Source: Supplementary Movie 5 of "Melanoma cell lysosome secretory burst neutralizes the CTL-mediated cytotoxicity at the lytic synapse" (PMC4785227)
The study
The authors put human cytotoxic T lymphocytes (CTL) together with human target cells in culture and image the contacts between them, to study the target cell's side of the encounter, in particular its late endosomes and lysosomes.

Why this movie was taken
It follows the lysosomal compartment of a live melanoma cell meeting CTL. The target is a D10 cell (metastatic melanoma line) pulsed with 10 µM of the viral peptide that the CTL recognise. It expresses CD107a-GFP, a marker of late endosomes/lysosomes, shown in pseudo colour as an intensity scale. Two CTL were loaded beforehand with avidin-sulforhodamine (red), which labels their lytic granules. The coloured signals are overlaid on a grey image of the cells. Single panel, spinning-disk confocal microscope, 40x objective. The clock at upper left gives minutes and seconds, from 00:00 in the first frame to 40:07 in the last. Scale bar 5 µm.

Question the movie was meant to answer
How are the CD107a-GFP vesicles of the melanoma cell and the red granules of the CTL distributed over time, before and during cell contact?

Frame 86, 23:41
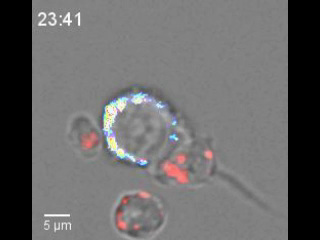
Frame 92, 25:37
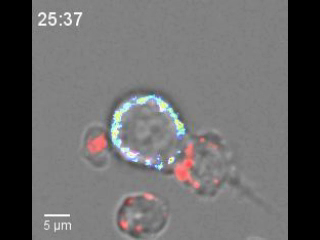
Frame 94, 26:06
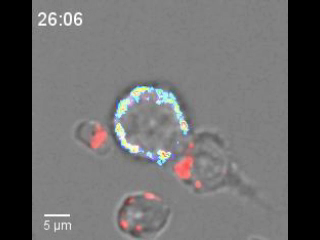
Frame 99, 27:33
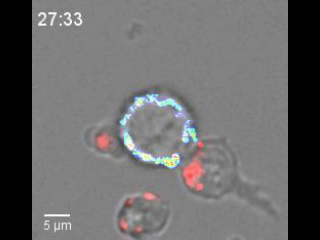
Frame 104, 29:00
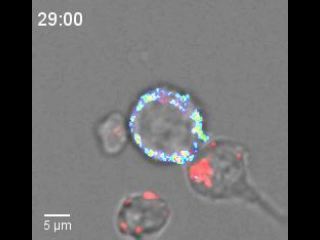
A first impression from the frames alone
D10 lysosomes reverse their polarity in two steps: they leave the far side as CTL granules dock, then build up at the synapse minutes later. Frames: at 23:41 the CD107a band lies opposite the CTL and the contact is nearly bare. Between 24:39 and 25:37 the band spreads along both flanks as the granules reach the contact. Vesicles flank the contact at 26:06, nearly bridge it by 29:00 and are enriched there at 30:27. Established knowledge: calcium entry through membrane wounds drives lysosomes to fuse locally with the surface, and lysosomes travel both ways on microtubules. Inference: the first step (loss of far-side anchoring) and the second (capture at the synapse) could have different triggers. Adhesion alone had several minutes to recruit lysosomes and did not. Recruitment to the synapse is what the study looks for; the delay, the two steps and the filling from the edges inward are the less expected parts.

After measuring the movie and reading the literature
Melanoma lysosomes switch sides towards the attacking T cell
In one melanoma cell the lysosomes sat away from a newly attached killer T cell (and near an earlier one), then from about when the new T cell's granules arrived they spread evenly and gathered at its contact; one gradual process explains this about as well as two separate steps.

Limits first. This is one cell in one optical section; the sequence appears in 0 of 2 other CD107a-GFP movies; the proposed causes (granule release, pores, calcium) are not imaged; and rolling of the target cannot be settled without volumes.

What is seen is solid. A killer T cell touches the melanoma cell from the right at about 18 min. Against an even rim, the contact sector holds 0.09 of its share at 20-23.5 min, 1.05 at 26-30 and 1.84 at 30-35, while the opposite sector goes from 1.94 to 1.04 to 0.90. Repeated frames were removed, and sector width or coverage does not change the order.

The 'two steps' are not needed. Far-side loss and contact gain begin together within error, about when granules arrive. A ramp beats steps in each sector, and a ring model in which spreading and attraction start together fits no worse than one in which attraction starts later. Against this, the two sectors finish 5 min apart, and that model misses the peak at 32-34 min, so a second late process is possible.

The starting polarity predates this T cell: the right side was bare from 8-9 min. The far side lies towards a first, small T cell, which drew back slightly as the band dispersed. The reversal may be a switch between two contacts. The right T cell's broad contact also compacted as the gap closed, and an earlier polarity change took about 2 min without it.

Rolling is disfavoured, because polarity collapses, both gap edges close and the signal does not dip. Yet a clockwise turn near 23:41-24:10 is suggested by both lysosome profile and nucleus.

Movie 13's band stays put for about 10 min and moves as the cell collapses; in SNAP-23-silenced Movie 11 it never moves to the T cell. Movie 8, by another assay, shows a delay.

The paper reports recruitment and prints this reversal in Fig 4a without comment. Its Fig 3f ratios in 60 pulsed conjugates show none with a strong far-side bias at 5 min, so this start may be unusual. Fig 4a's times run about three times faster than the movie clock, so minutes are unsafe. Later work ties recruitment to calcium (cited; original unavailable). This is a modest one-cell extension of a known response.

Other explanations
1. Switch between two synapses (about 0.4, compatible with the best explanation). FOR: band drifts towards the left CTL; left granules lie 10.5 px from the rim at 17-24 min and 15.5 px at 24-29 min (n = 14 and 10 frames, p = 0.004, frames not independent); that CTL is out of focus or dim from about 29 min. AGAINST: the band began at 225-250° while that CTL's granules were 27-30 px away.
2. Rolling of the D10 cell (about 0.2); the decisive test, volumes, cannot be run. FOR: centroid turns from 198° to 240° over 23:12-25:08; best profile shift 23:41 to 24:10 is 30° (0.83, against 0.64 unshifted), to 24:39 80° (0.79 against 0.36); the best nuclear peak at 23:41 is also 30° (0.65 against 0.52 at 0°, second peak 0.57). The cell travels about 35 px. AGAINST: in-plane turning would keep polarity but R falls from 0.49 to 0.14; both gap edges close; no signal dip; 35 px of no-slip rolling is about 60°, not 180°.
3. Two steps with separate triggers, the first reader's (about 0.2). FOR: near-even at 26-30 min; midpoints 3 min and ends 5 min apart; late peak above the model. AGAINST: onsets coincide; no BIC gain.
4. Geometry (contributes, about 0.3): broad CTL footprint hides or excludes the rim, then compacts. Cannot explain the 1.84-fold enrichment or the bare sector before contact.
5. Focus or display scaling (about 0.1): within-frame ratios and coverage agree.
6. Unprompted switching (about 0.2): at 7:15-9:10 the rim went from even to polarised in about 2 min without the right CTL.

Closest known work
Nearest opened: PMC4785227 (source): same cell, recruitment to the synapse; left over are the far-side start, the even stage and the later completion at the contact, in one cell. PMC11458426 (opened): cancer-side CD63 vesicles at NK synapses; cites earlier work in which calcium waves after first degranulation mobilise melanoma late endosomes/lysosomes to the synapse. That work, Filali 2022 (PMC8849291), was not available, may hold the kinetics, and limits any novelty claim. PMC6881447 (opened at 'lysosom' only): CTL self-protection, not target lysosomes. PMC4814109, PMC3776555 (abstracts only): lysosome exocytosis in repair, no CTL.

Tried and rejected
Nuclear-texture tracking recovered a synthetic 20° turn, but real peaks at 23:12-24:10 were not distinct; inconclusive and reported under rolling. Sigmoid midpoints 24.4 and 28.4 min suggested two steps; ramps and the ring model did not need them. The free-radius circle shrank late, so radius was fixed. Movie 13 after 20 min not used: target collapses. Searches found no report of a two-step reversal.

